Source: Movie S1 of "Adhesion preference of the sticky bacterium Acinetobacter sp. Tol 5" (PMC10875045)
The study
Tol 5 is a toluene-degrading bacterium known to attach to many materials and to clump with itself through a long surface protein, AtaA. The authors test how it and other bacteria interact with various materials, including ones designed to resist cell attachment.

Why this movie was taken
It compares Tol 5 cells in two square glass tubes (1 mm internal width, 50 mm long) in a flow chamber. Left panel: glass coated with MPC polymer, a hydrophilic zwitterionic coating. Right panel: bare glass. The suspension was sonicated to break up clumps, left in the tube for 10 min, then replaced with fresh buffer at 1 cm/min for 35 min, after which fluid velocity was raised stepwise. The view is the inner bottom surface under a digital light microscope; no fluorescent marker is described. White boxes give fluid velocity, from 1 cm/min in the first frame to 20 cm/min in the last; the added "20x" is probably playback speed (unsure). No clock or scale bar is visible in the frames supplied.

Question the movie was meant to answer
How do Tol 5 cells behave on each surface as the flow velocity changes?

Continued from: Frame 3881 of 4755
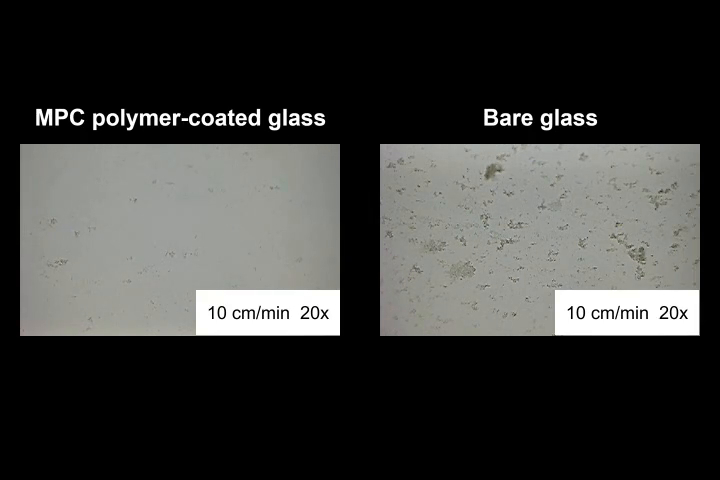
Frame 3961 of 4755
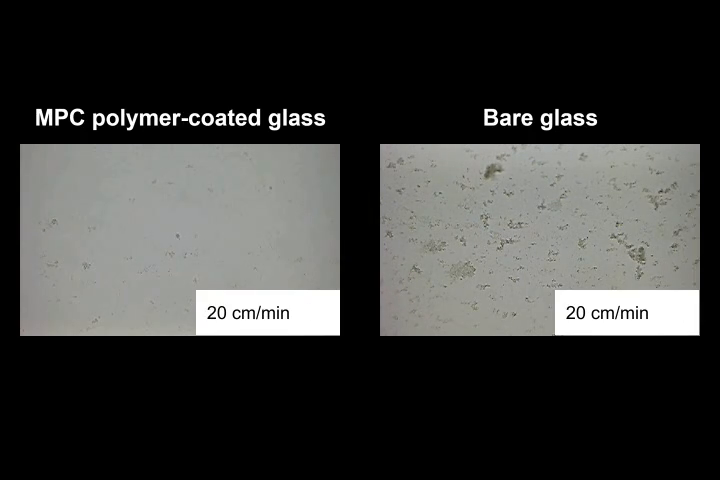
Small Tol 5 groups travel over the MPC polymer at 10 cm/min by leaps and halts, one at a time. A compact group that has recently come in from upstream makes a long leap into mid-view, then advances in shortening steps and almost stalls near a cluster of smaller ones, although nothing collides with it. Another small group nearer the floor's lower side leaps and stops in the same way. An elongated group farther upstream, left from the earlier collision, slips a little, rests, then makes a clear jump downstream around the change to 20 cm/min. Each is probably held by only a few weak contacts that fail and re-form, as in the large aggregates. The tiniest groups nearby keep their places, perhaps because they sit lowest in the slow fluid.

The flow has only just reached 20 cm/min, roughly doubling wall shear to perhaps 30 millipascals. The jump could be a first response to it or a last slip at 10 cm/min, with real time possibly cut between segments.

Bare-glass clumps and flat patches hold their places and outlines over this stretch, so their adhesion, probably through AtaA, lasts to the end of the 10 cm/min stretch.

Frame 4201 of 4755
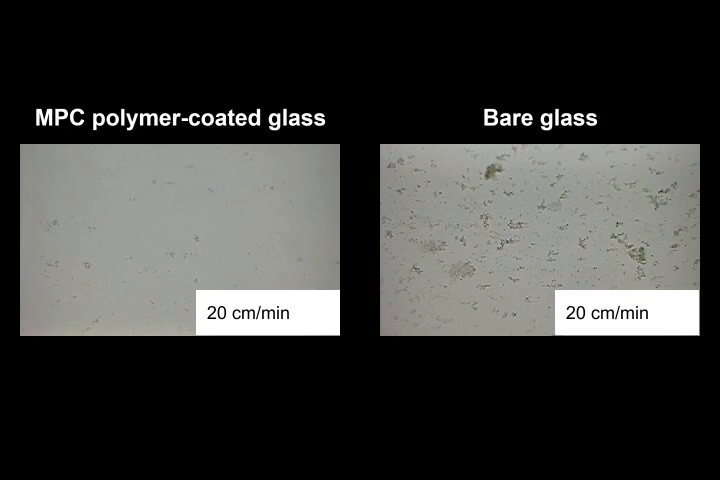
Most Tol 5 groups left on the MPC polymer withstand the step to 20 cm/min, but one small group shows how precarious that hold is. The compact group in mid-view first shifts and reshapes only slightly, then suddenly jumps several of its own lengths downstream and stops where a tiny group had been sitting, with no aggregate hitting it. Its outline is more lobed afterward, so it probably met and took in that group, whose footholds, or new AtaA-AtaA bonds, may have halted it. Overlap without bonding is also possible.

The other resolvable groups keep their places. They have already outlasted every weaker flow, so the survivors are probably those with the lowest profile or best footholds. Without the "20x" label, this is probably only seconds of real time, and the hold may again be a pause.

Clumps and flat patches on bare glass keep their positions and outlines, so adhesion there survives the first moments at roughly 30 millipascals.

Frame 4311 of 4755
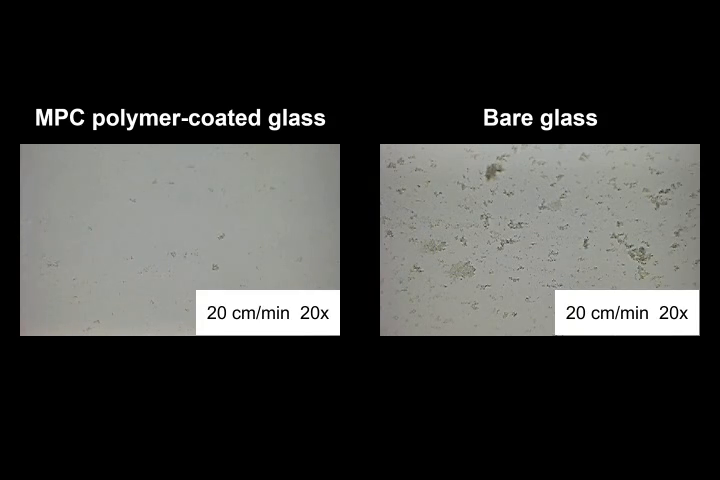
Tol 5 groups on the MPC polymer lose the hold they showed just after the step to 20 cm/min, so at this shear too it was a pause. The group that had just jumped creeps on in short steps, changing outline as if turning. A second compact group upstream slips twice, then is gone from its place, and a similar group on the same line appears far downstream, probably the same cells after a long leap. Weak contacts with the coating probably still break and re-form, but re-catch less often as drag rises.

Two huge, dense aggregates then cross in quick succession. Cells along the first one's route mostly remain, so it probably rode above the floor. After the second, groups near the upstream edge, one that had just slipped there and a newcomer ahead of it are missing, probably swept up or knocked loose. The sparse cluster in mid-view and several tiny groups still stay.

On bare glass every clump keeps its place, but a few now give: one middle-sized clump tips and draws in, a small one farther upstream swings its arms downstream, and cells on the downstream side of the largest downstream aggregate spread outward. All remain anchored, which fits AtaA holding the glass at roughly 30 millipascals while looser cells bend.

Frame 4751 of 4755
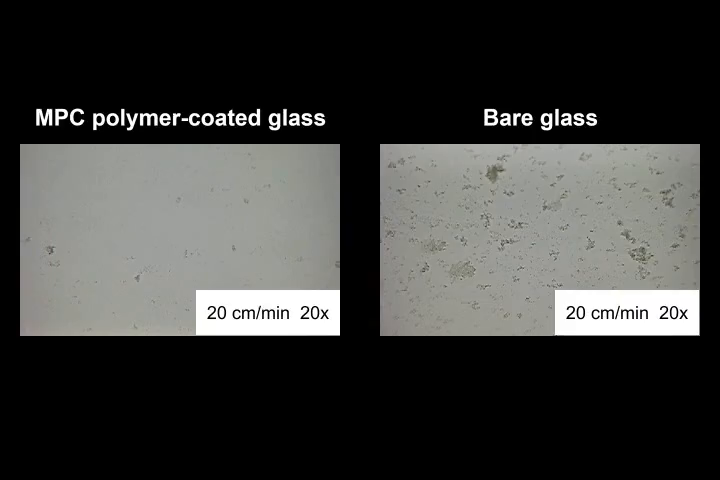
At 20 cm/min many Tol 5 clumps on bare glass yield, but by bending or toppling about their anchors rather than leaving. Upstream of the largest aggregate in the downstream half, the free end of a strand folds downstream into a compact knot. Nearby, a branched clump narrows, then swings against the strand beside it. The clump that had drawn in opens out again slightly downstream, so it probably tipped over and regained its grip. A small clump near the upstream end swings over in the same way, leaving one cell cluster at its old site, and the tall dense aggregate leans. Raised parts held mainly by other cells probably give way, while cells touching the glass hold, presumably through AtaA. The flat patches and most small groups do not move.

On the MPC polymer, the compact group creeps, then speeds toward the downstream edge. In the sparse mid-view cluster, one group creeps into its neighbour, then a body of cells moves on in steps and out of the cluster, with no aggregate hitting it, while other cells of the cluster stay. Newcomers arrive from upstream. The coating thus retains few cells, mostly as tiny groups, whereas glass keeps nearly all its clumps up to roughly 30 millipascals.

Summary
Tol 5 clumps are held by two kinds of contact: cell to cell and cell to surface. AtaA is known to make both, but it is not visible here. On MPC polymer the surface contacts usually fail first. At 1 cm/min the largest aggregate rests, then pulls free of a branched part and slides (by frame 851). At 2 cm/min (frames 1001–1991) clumps bend around their footholds in one burst, then slip, merge and appear to roll. At 5 cm/min (to about frame 2980) they hold briefly, then leave in separate slips, collecting smaller groups. At 10 cm/min (to about frame 3960) huge aggregates cross and clear cells along some paths, and some small groups slip unaided. At 20 cm/min two more huge aggregates pass, and few cells remain, some of them newcomers. Most clumps stay whole as they move, shedding only small tufts. On bare glass nearly every clump keeps its place, but raised parts yield increasingly: an arm folds at 2 cm/min, a clump tips at 5, several shift at 10, and many bend or topple at 20 (frames 4311–4751).

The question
The movie answers the question clearly for these two fields. On MPC polymer, Tol 5 clumps already slide at 1 cm/min (frame 851), travel and merge at 2 cm/min (frame 1851), leave at 5 cm/min (frame 2581), and are mostly gone by the end (frame 4751). On bare glass, 57 of 58 resolvable clumps still have cells at or beside their starting place at 20 cm/min; they deform but do not leave. It answers only partly why. No AtaA-lacking cells are shown, so AtaA's role rests on earlier work, in which such mutants hardly adhered to glass under flow [PMC5974025]. Exact thresholds are also unclear: clumps slip after delays at constant flow, real time is uncertain, and single cells are barely resolved.

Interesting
1. Moving aggregates on the coating seem to collect cells (frames 1851, 2581, 2891, 3371–3881). A poorly adhesive surface might thus promote larger clumps. Merging is fairly certain; collection by the huge aggregates is less so, since they may push cells aside, and some pass over groups that stay (frames 2981, 3371, 4311). Mixing two differently labelled populations and imaging in three dimensions would test this, with and without AtaA.

2. After each flow step polymer clumps deform or slip briefly and stop, then slip on at unchanged flow once playback speeds up (frames 1251, 2231–2581, 3221–3371, 4201–4311). At 2, 5 and 20 cm/min the response lags the label, probably because the faster flow arrives later. Weak contacts may break and re-form, so detachment depends on time as well as shear. The slips are certain, but the cause is a guess, and the pauses partly reflect slower playback. Long real-time recordings at constant flow, measuring dwell times, would test it.

3. On bare glass, arms fold and clumps tip without leaving, first at 2 cm/min and far more often at 20 (frames 1851, 2581, 3581, 4751). Cells touching the glass may anchor flexible upper cells. I am fairly sure of the bending, less of the anchors. Side-view or confocal imaging, stepping the flow up and back down, would show whether the bending is reversible and where the anchors lie.

